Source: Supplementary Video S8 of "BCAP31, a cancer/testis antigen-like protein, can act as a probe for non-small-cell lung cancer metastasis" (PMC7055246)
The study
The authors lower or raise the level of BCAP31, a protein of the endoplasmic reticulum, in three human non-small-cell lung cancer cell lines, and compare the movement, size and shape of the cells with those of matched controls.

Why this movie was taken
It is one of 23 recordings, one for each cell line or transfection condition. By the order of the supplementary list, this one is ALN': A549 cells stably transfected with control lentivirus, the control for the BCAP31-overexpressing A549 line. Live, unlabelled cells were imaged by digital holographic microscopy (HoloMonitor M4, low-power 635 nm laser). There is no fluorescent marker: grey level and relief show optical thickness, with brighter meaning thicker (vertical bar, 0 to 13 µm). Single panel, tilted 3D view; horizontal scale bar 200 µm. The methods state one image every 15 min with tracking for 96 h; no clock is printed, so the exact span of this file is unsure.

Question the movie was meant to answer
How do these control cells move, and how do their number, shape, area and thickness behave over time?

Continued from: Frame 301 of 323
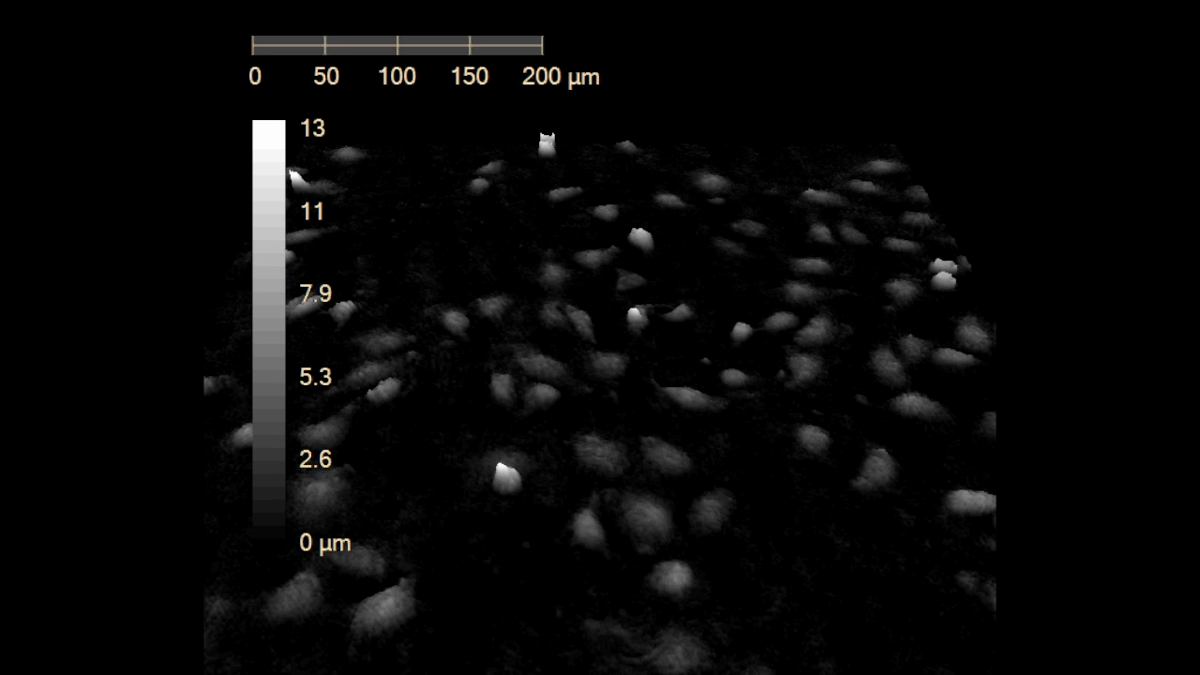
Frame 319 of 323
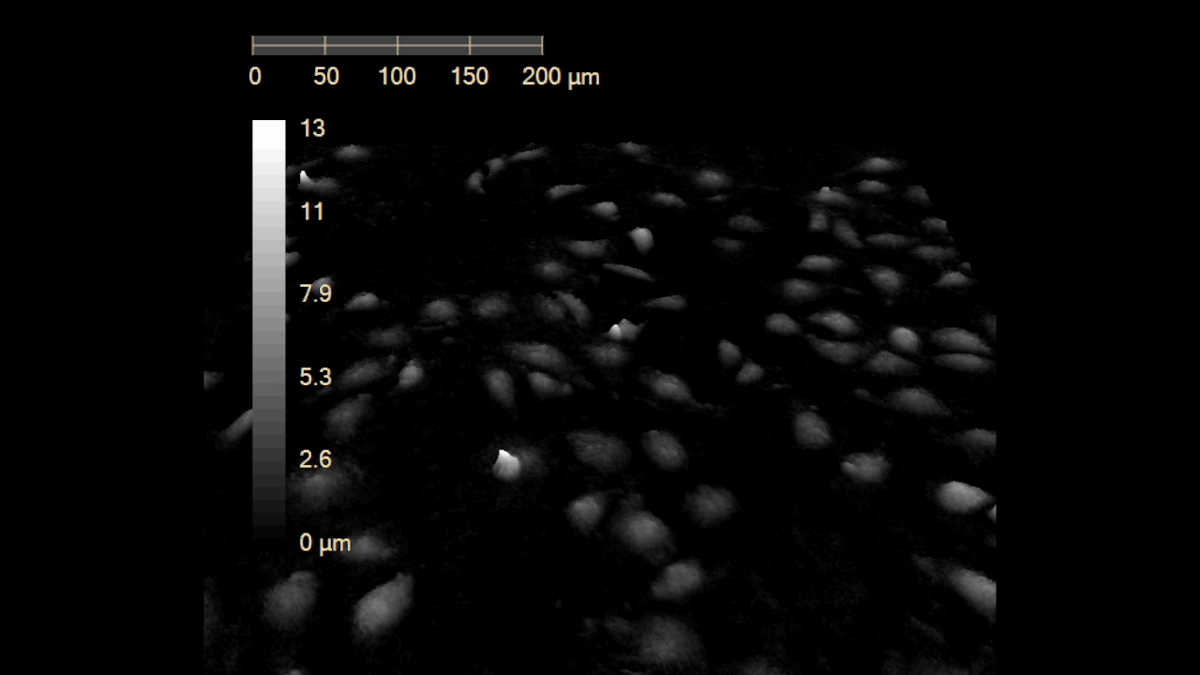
The A549 cells spend this interval mostly recovering from division, and I see no new clear cleavage. The tall side-edge daughters drop quickly to low, separate cells. The fork-topped cell at the far border also sinks and ends as one low, elongated cell with no clear second daughter, so its rounding probably did not end in division, although a daughter beyond the border cannot be excluded.

The thin strand between the sisters above the curved cell is lost early. The compact sister then flattens and moves toward the formerly cradled cell, while the other briefly domes and flattens again, probably a contraction between crawling steps. One side-trio daughter also thickens beside its flat sister. Nearby, two cells lengthen side by side.

The compact cell above the central cluster stays single and loses height, so its late thickening was not followed by division. The isolated bright cell never visibly divides. The low neighbour that first lay on one side of it now lies on the other, as if that cell had crawled past or beneath it, which fits a passive, arrested or dead cell. Overall, these control cells rise by roughly two-fifths in resolved number while crawling locally, thickening briefly for division and then re-spreading, with bare substrate still available.

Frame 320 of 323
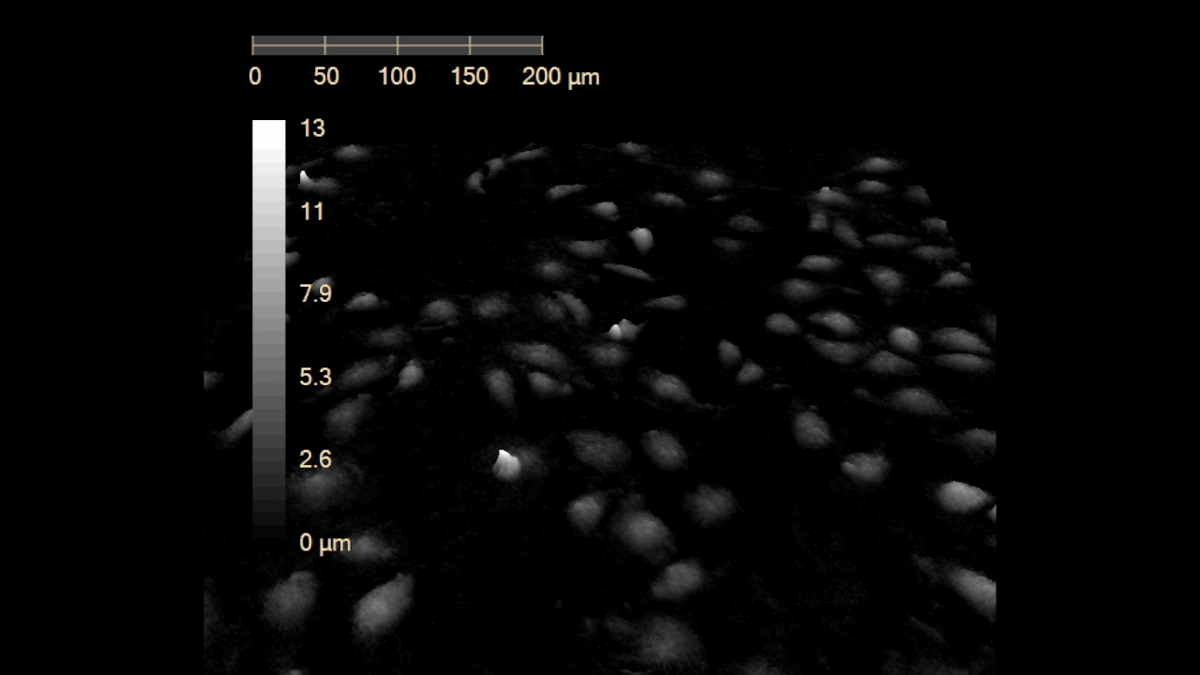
The A549 cells do not change over this single step: none rounds up, cleaves, extends a process or changes neighbours. The movie holds each recorded image for six frames and this frame shows the same image again, so the stillness does not mean that migration or the cell cycle has stopped.

The culture therefore stays in the state just described. Most cells are low and spread, as expected of adherent interphase cells, and bare substrate remains between them, so lack of space is unlikely to be limiting growth across the whole field. The few thick cells keep their height, including the isolated bright cell and the compact cell above the central cluster. Both have been present and undivided since the start, so they look more like slow, arrested or poorly spread cells than cells about to divide, but their state is not reported by thickness alone.

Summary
A549 cells alternate between spreading through adhesions, crawling by protrusion and rear retraction, and rounding to divide. The file has no clock, so times are frame numbers; it contains 54 recorded images, each held for six frames. The culture starts sparse, with many compact cells and a tight central group of about six (frame 1). By frame 91 that group has spread into a larger set of low cells, through division plus recruitment, and it later opens into loosely spaced cells (frames 145–253). Divisions recur through most of the film: a low cell becomes a tall dome, often for only one or two recorded images, splits into two, and the daughters flatten. Clear examples fall in frames 67–91, 103–127, 127–145, 163–193 and 193–205, with bursts in 217–229 and 253–271. In other work, adhesions are dismantled at mitotic entry to allow rounding (PMC9106588); here adhesion, cortical tension and integrins were not labelled. Crawling is mostly local, and contacts form and break repeatedly. By frame 320 most cells are low and spread, with bare substrate left. Frames 301–320 add no clear new division.

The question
The movie answers it partly. Movement is local and intermittent, with tails drawn out and retracted (frames 229–253) and no shared direction apparent. Cell number rises: in the part of the field clear of the scale labels, resolved cells go from about 47 to about 68, roughly 1.4-fold, although cells also cross the field edges. If the stated 15 min applies, the film spans about 13 h and that rise would mean doubling in about a day; this is a guess about the clock. Shape varies between oval, spindle and curved. Cells end lower: the typical apparent peak falls by about a third, from roughly 5 to 3.5 µm, while thickness rises briefly to about 12 µm at division (frames 85, 133, 223). Tilted perspective and the missing clock prevent reliable speeds and areas. As a control alone, it cannot show what BCAP31 does; that needs the matched overexpressing film.

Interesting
Sister cells often recover unequally. In the pair born inside the cluster at frame 205, one lowers by frame 229 while the other stays domed until frame 253 and is low by 259. Sisters may differ in adhesion, inherited contents or local crowding. I am fairly confident of the delay, not its cause. Imaging paxillin and myosin in isolated sister pairs on adhesive micropatterns would separate these.

One isolated cell stays tall and undivided throughout. It barely moves until a low, spread cell reaches it (frames 223–241), then shifts about its own width, and by frame 319 that neighbour lies on its other side. It may be arrested, poorly attached, or dead and carried along. I am confident it persists, unsure of its state. A second compact cell, beyond the central cluster, also never divides. Phospho-histone H3, annexin V and a viability dye would tell.

The compact group at frame 1 disperses while bare substrate remains. Cell-cell adhesion may be weak relative to traction, or the group may simply be spreading after seeding. I am moderately sure of the dispersal. E-cadherin imaging and blocking, with later seeding times, could test it.

